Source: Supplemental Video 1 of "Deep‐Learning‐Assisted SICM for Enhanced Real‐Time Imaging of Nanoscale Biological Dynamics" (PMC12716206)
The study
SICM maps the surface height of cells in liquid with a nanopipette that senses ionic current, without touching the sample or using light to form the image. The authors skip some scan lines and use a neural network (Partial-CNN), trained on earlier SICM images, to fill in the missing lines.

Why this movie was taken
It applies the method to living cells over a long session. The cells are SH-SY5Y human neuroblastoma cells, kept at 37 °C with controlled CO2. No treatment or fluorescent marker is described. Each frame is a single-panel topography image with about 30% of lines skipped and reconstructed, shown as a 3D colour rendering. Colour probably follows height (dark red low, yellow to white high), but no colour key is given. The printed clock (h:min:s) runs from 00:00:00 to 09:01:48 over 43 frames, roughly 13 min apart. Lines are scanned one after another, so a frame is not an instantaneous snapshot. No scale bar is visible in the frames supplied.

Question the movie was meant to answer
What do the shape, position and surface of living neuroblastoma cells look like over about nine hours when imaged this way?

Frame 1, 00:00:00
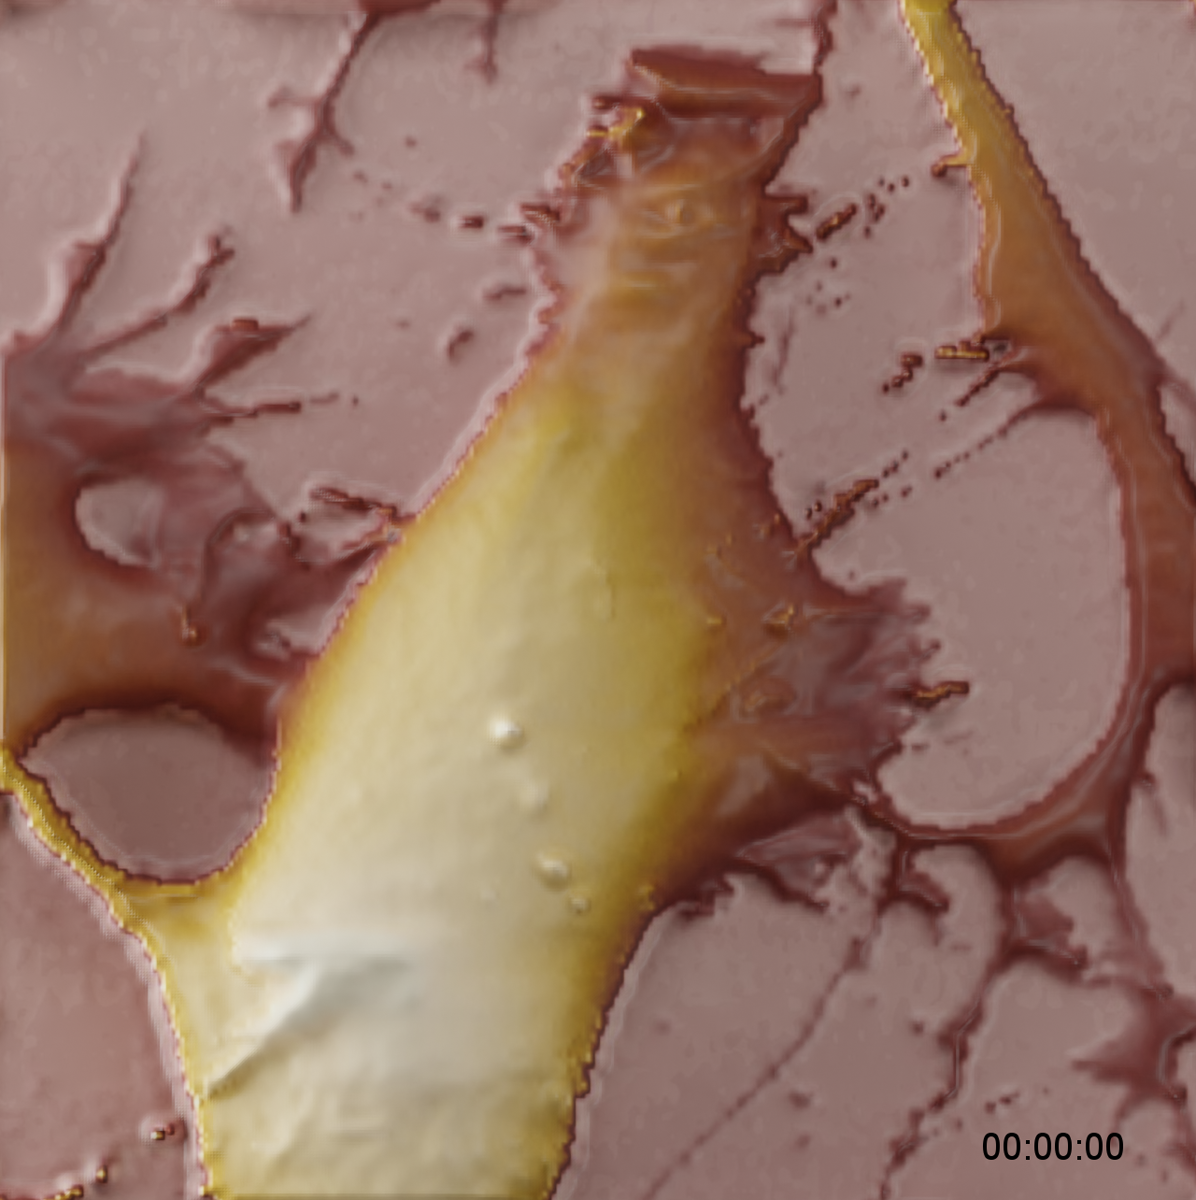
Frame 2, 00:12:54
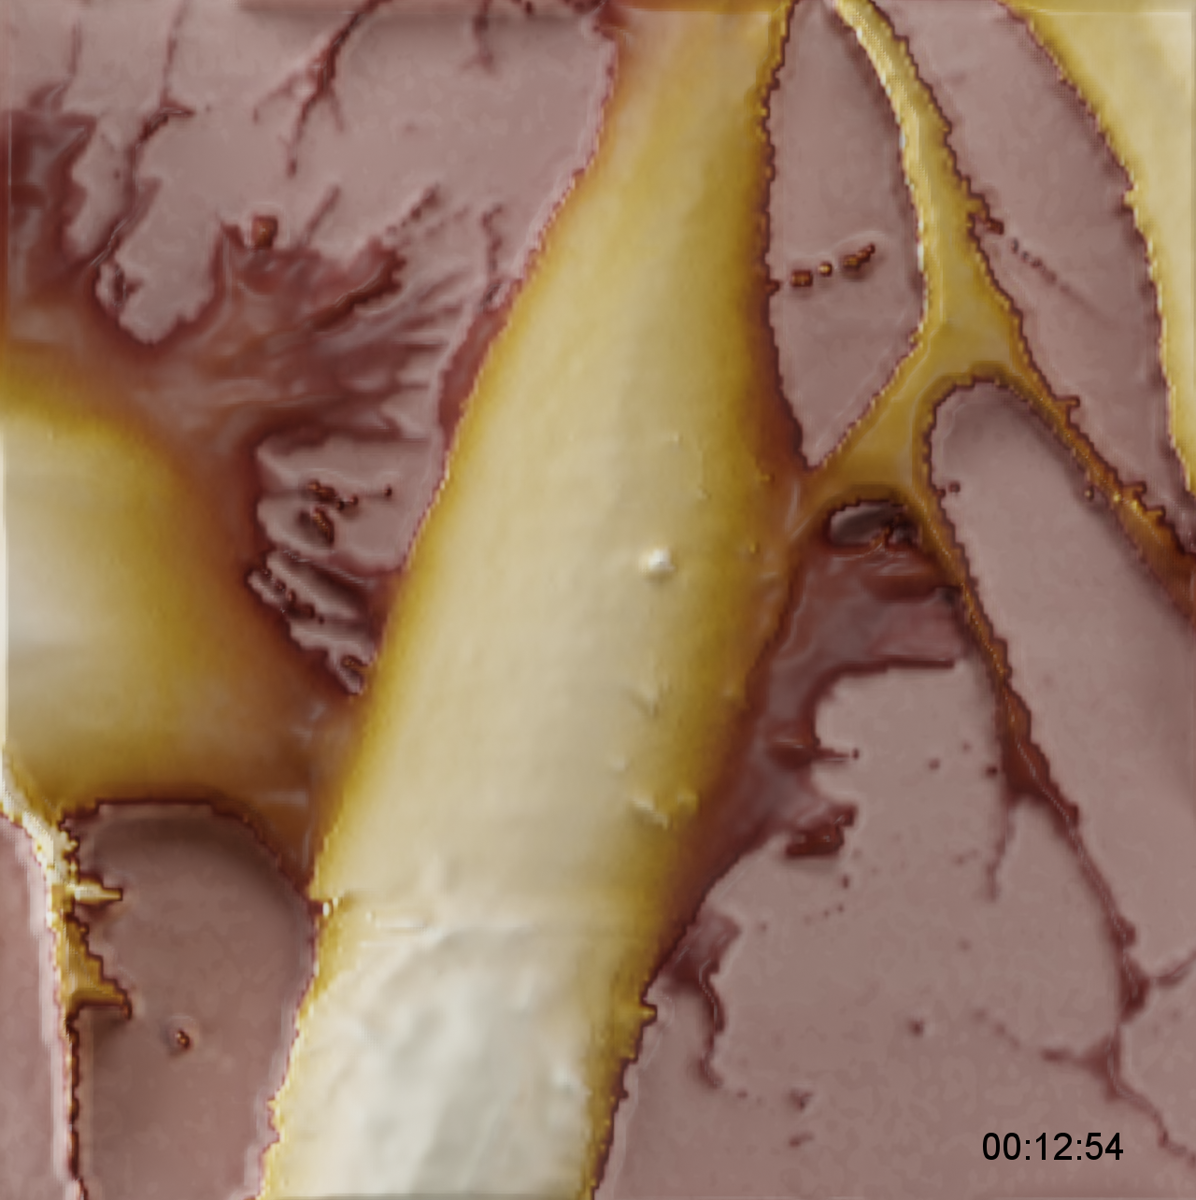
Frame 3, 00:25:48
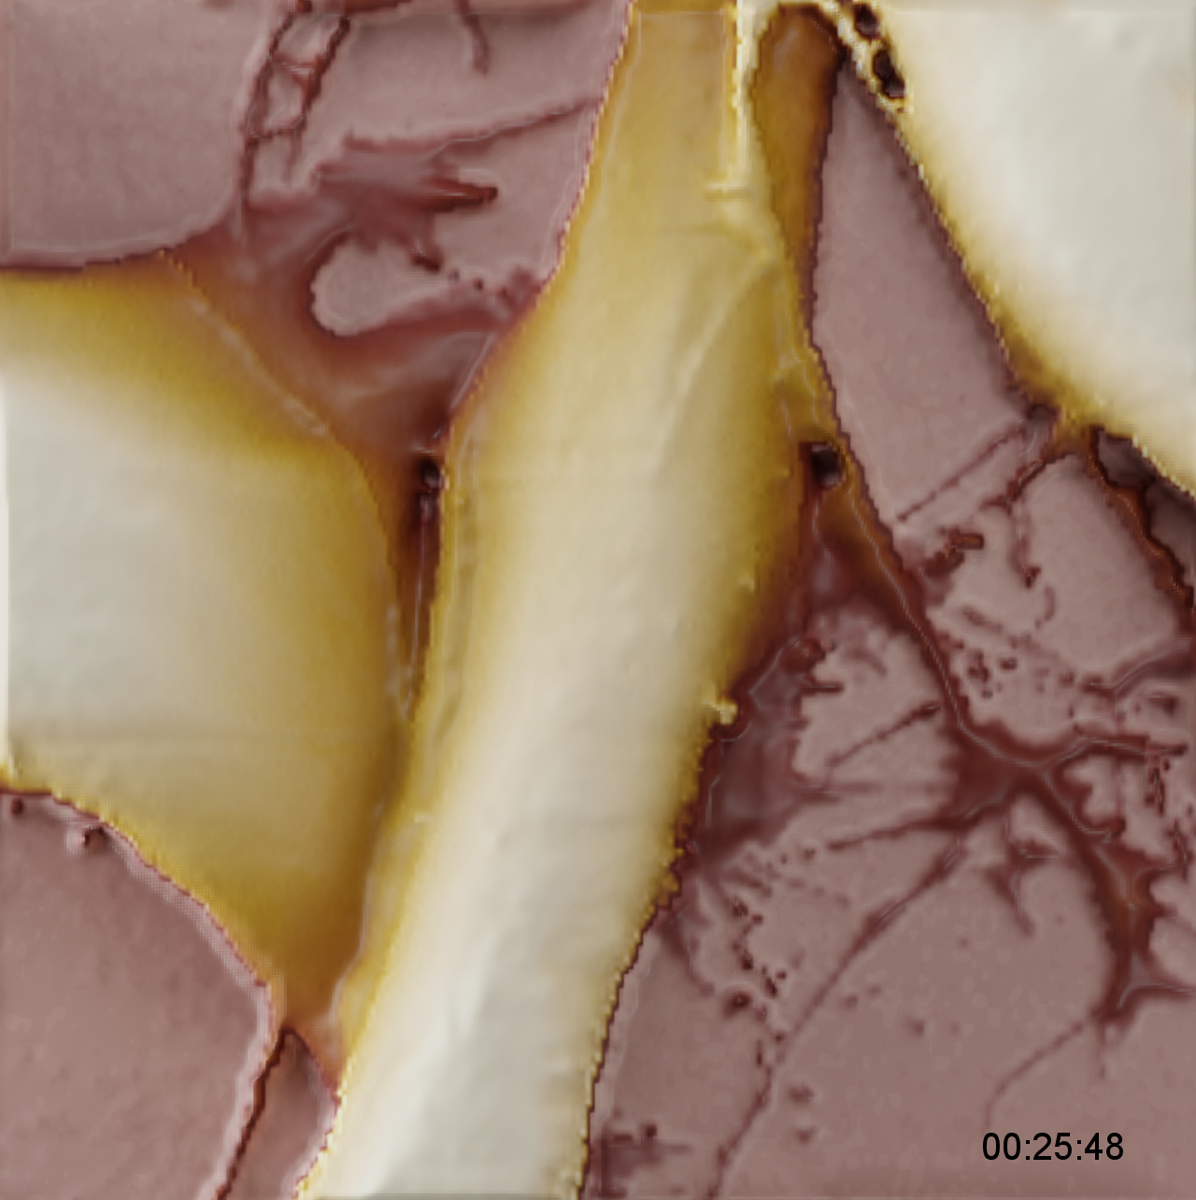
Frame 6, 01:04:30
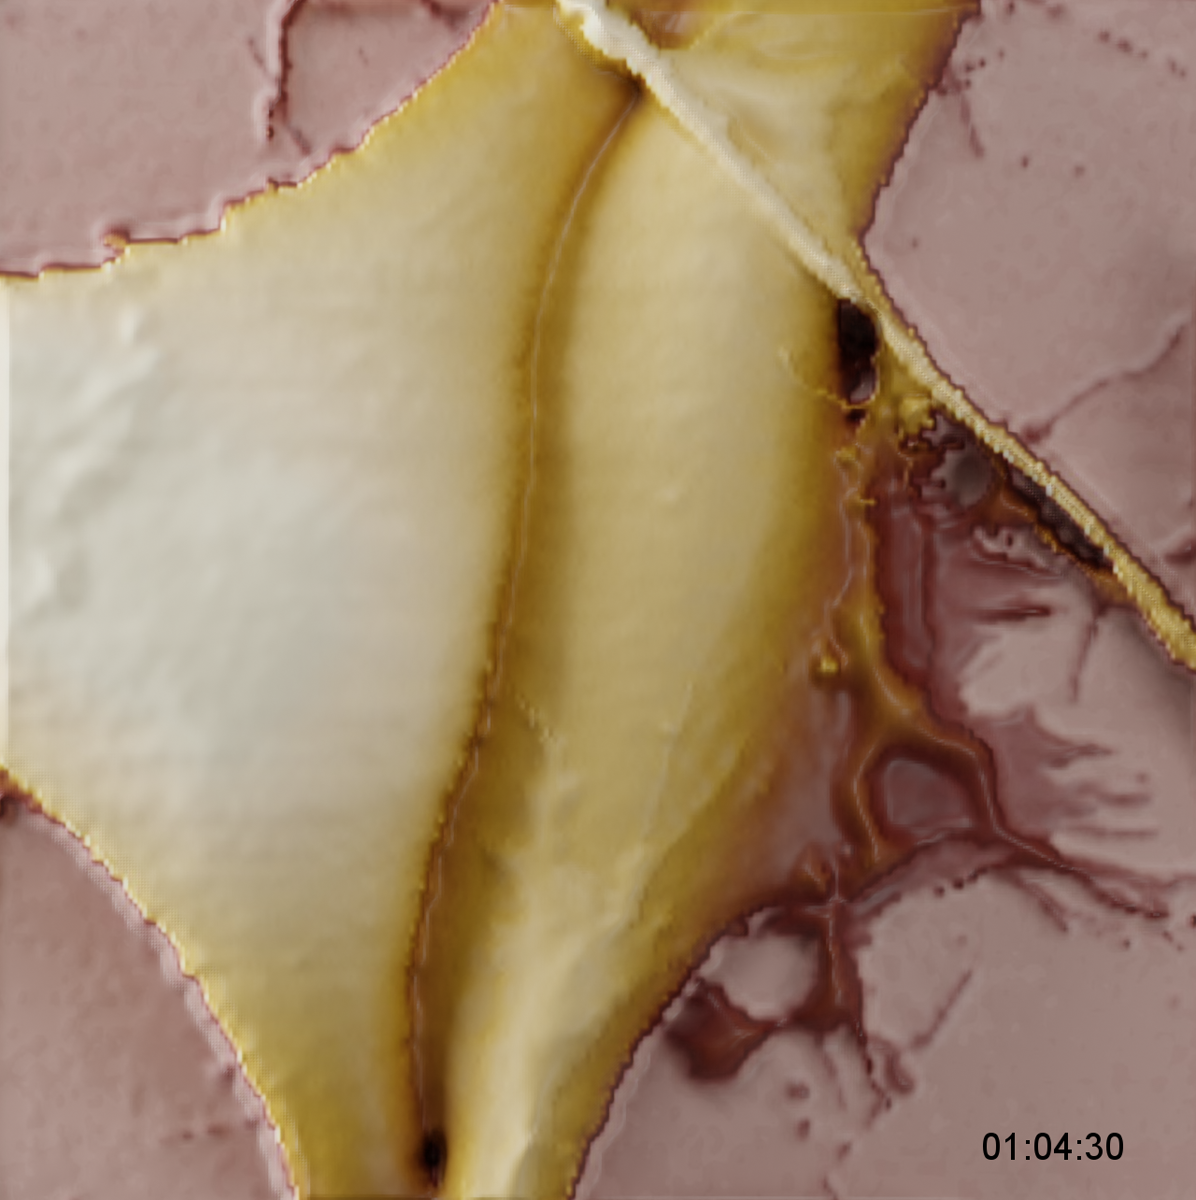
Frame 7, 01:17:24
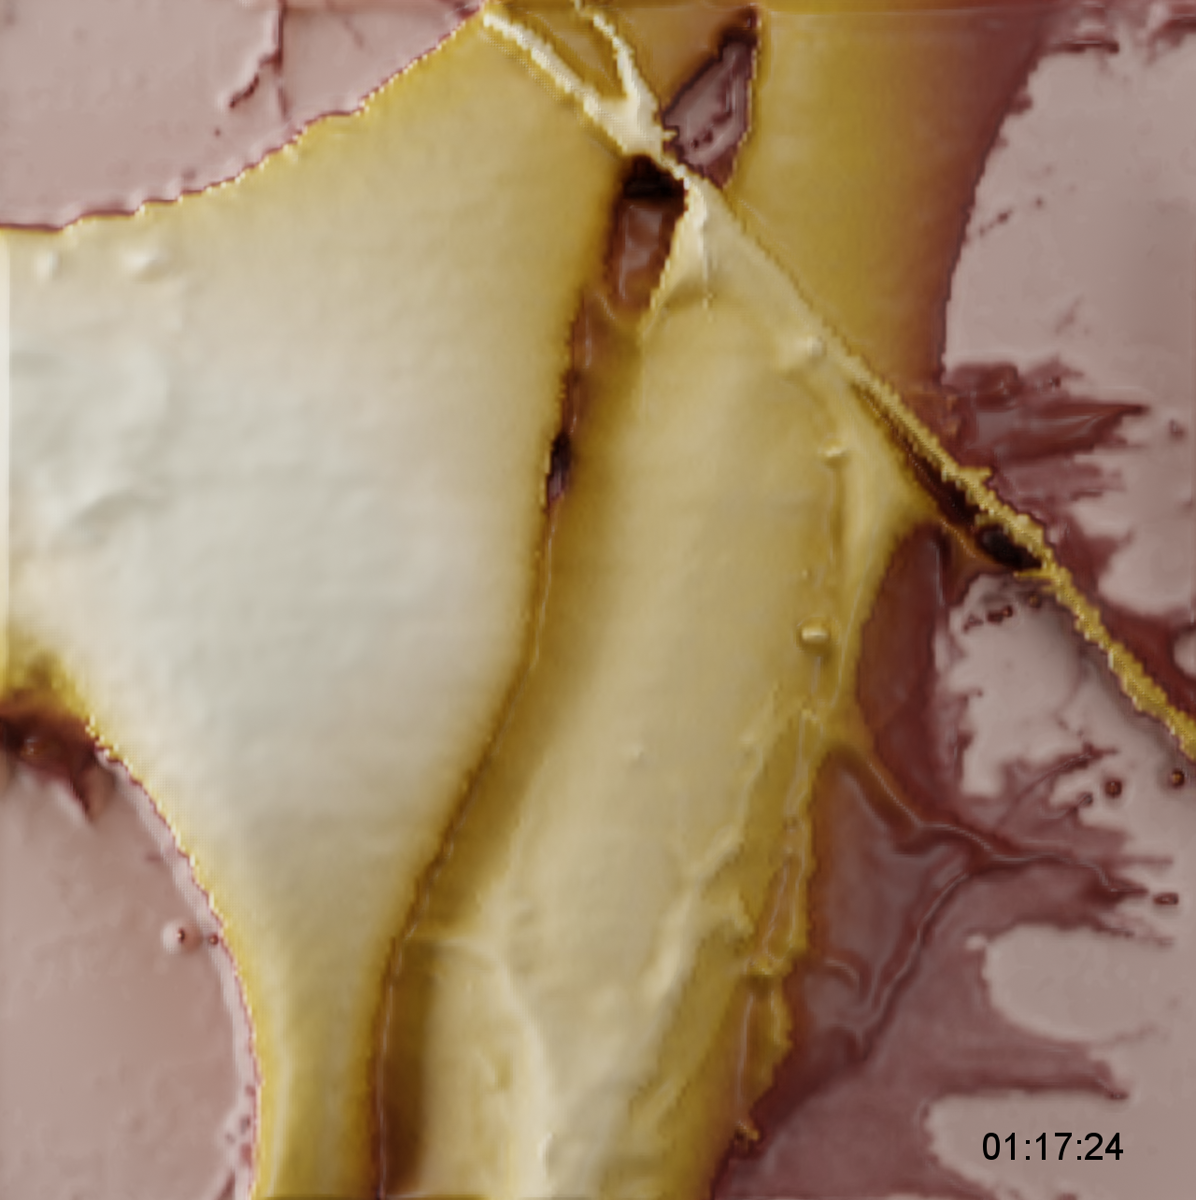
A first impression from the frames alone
One place on the substrate hosts strands, lamella, process, remnant and fan for most of the movie, even as the cells beside it rearrange. Seen: a branched strand network lies here in the first hour. A lamella spreads over it at 01:04-01:30. A robust outward process leaves from about the same place from about 02:00 to 03:39, breaks into beads by 04:30, regrows by 05:22, becomes a beaded strand, and is followed by a crumpled lamella and cycling fan from 06:27. Substrate marks hardly move. Cell identity is unclear between 02:47 and 04:30, so more than one cell may have used the site. The notes record separate regrowths but not continuity back to the original network. Established: retraction fibres and matrix left by cells can guide later protrusion. Inference: the memory may lie in the substrate deposit, not in the cell.

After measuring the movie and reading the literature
A persistently busy cell edge, memory unproven
In one nine-hour movie of neuroblastoma cells, thin outgrowths kept occupying one area beside a cell in all 24 usable late frames, but the first hour's strand pattern left no visible trace and did not predict where they stood, so an active cell edge is likelier than a memory in the dish.

The limits first: there is one field, one movie and no label. Whether removing the strands stops the outgrowth, the test the memory idea needs, cannot be run. The tests that can be run came out against memory of the first network, or mixed.

The first reader saw strands, a lamella, a process, beads and a fan succeed one another on one patch beside a neuroblastoma cell. The sequence is real. Thin outgrowth, excluding cell body, occupies the lower-right site in 38 of 42 unique frames, and in 24 of 24 from frame 19 on; in frames 9-12 cell body covers it. Later, the site stands out: 8 of 352 equal windows match it in frames 19-30 and 4 of 352 in 31-43. In frames 1-18 it does not, with 231 of 352 windows doing as well. The dish is steady, by dots matched in 19 of 24 and 13 of 13 frames.

The step back to the first hour fails. The early network is broad, and its map predicts later protrusion no better than shifted copies (r -0.14 to 0.05), while the same test links frames 22-30 to 31-43 (r=0.70, 1.2% of shifts as high). Even frames 10-21 do not predict later positions above chance. The old strands leave no visible trace on bare substrate.

From frame 19 there is no clear leaving and returning. At frames 29-30 a faint lamella remnant and a beaded strand remain, and the fan of frame 31 grows beside them with a tether attached. At longer lags the protrusion follows the cell better than the dish (0.51 vs 0.35 in frames 31-43; dish better in 1 of 7 pairs). Against this, the most distal strand in frames 19-30 fits the dish slightly better, as do short lags (8 of 11 pairs), and the late fan varies only 19 px in dish height against 39 px relative to the cell centre (12 frames), although frames 19-30 show the reverse. Local anchoring therefore remains possible. The left flank also protrudes in all 24 frames but its height shifts, so persistence alone is not special.

My reading is a persistently active, tethered cell edge (about 0.65), perhaps helped by its own threads (about 0.2). Mechanism is inferred.

The source paper shows these frames in Figure 3e without comment; its text, supplement and Figure 4 add nothing. Retraction-fibre tracks, footprints and respreading along fibres are known. Frame 42 duplicates 41, and cell identity before frame 19 is uncertain.

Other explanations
1) Memory in the original network's deposit (reader's inference), about 0.05. Needs early-late spatial correlation, better fit in dish coordinates and loss after track removal. First failed with a working control; second is mixed; third cannot be run. No visible trace. Invisible matrix is not excluded.
2) Local anchoring along the cell's own later threads or adhesion sites (beads f21-22 to process f23-27; strand and remnant f28-30 to fan f31), about 0.2. For: distal overlap and the 19 px late spread favour the dish; edge strand stays within roughly y 850-1070. Against: strands shift by 30-100 px between frames, and 13 min sampling misses the order. It overlaps with the main explanation.
3) Open-side geometry alone, about 0.07. For: the left flank also has protrusion in 12 of 12 and 12 of 12 unique frames (f19-30, f31-43), so persistence is not unique to the right site. Its mean height moves from y~749 to ~571, however, so it is less fixed. Does not by itself explain the narrow late right band.
4) Artefact, about 0.03. Stage drift is excluded for f19-43 by the dots. Beading of thin threads may be line-scan or reconstruction breakup; the paper allows reconstruction artefacts at heavier masking.

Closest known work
Nearest, all opened. PMC10431708: fibroblasts leave a branched, sometimes pearling membranous network from retraction fibres; cancer cells follow and erase it, and removed tracks no longer attract. Same: look of the network and its loss once cells pass over. Differs: no later guidance is shown here.
PMC8257581: MDCK cells deposit fibronectin/laminin footprints that bias later paths, tested on conditioned substrates. Same idea as the reader's; no such test here.
PMC7614879: daughter cells respread along retraction fibres. Related to regrowth beside an attached thread; no mitosis established here.
PMC4167701: lamellipodia cycle at and overrun filopodial adhesions, in fibroblasts, on a seconds scale.
PMC12716206 (source).
Left as new: only a label-free height record of a long-lived protruding edge in one SH-SY5Y field; no new mechanism.

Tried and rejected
Patch registration was confounded by moving cell edges; replaced by isolated dots. First frame-of-reference overlap used near-body pixels, favouring the cell; repeated beyond 40, 80 and 160 px. Widest-point landmark jumps, not used. Site count including body replaced by non-body count. Checks gave no output. Body masks merge neighbours in f1-18, so frame tests cover f19-43 only. Rows below y=1090 excluded. Shift nulls on smooth maps are approximate. Not runnable: track removal, staining, other fields.

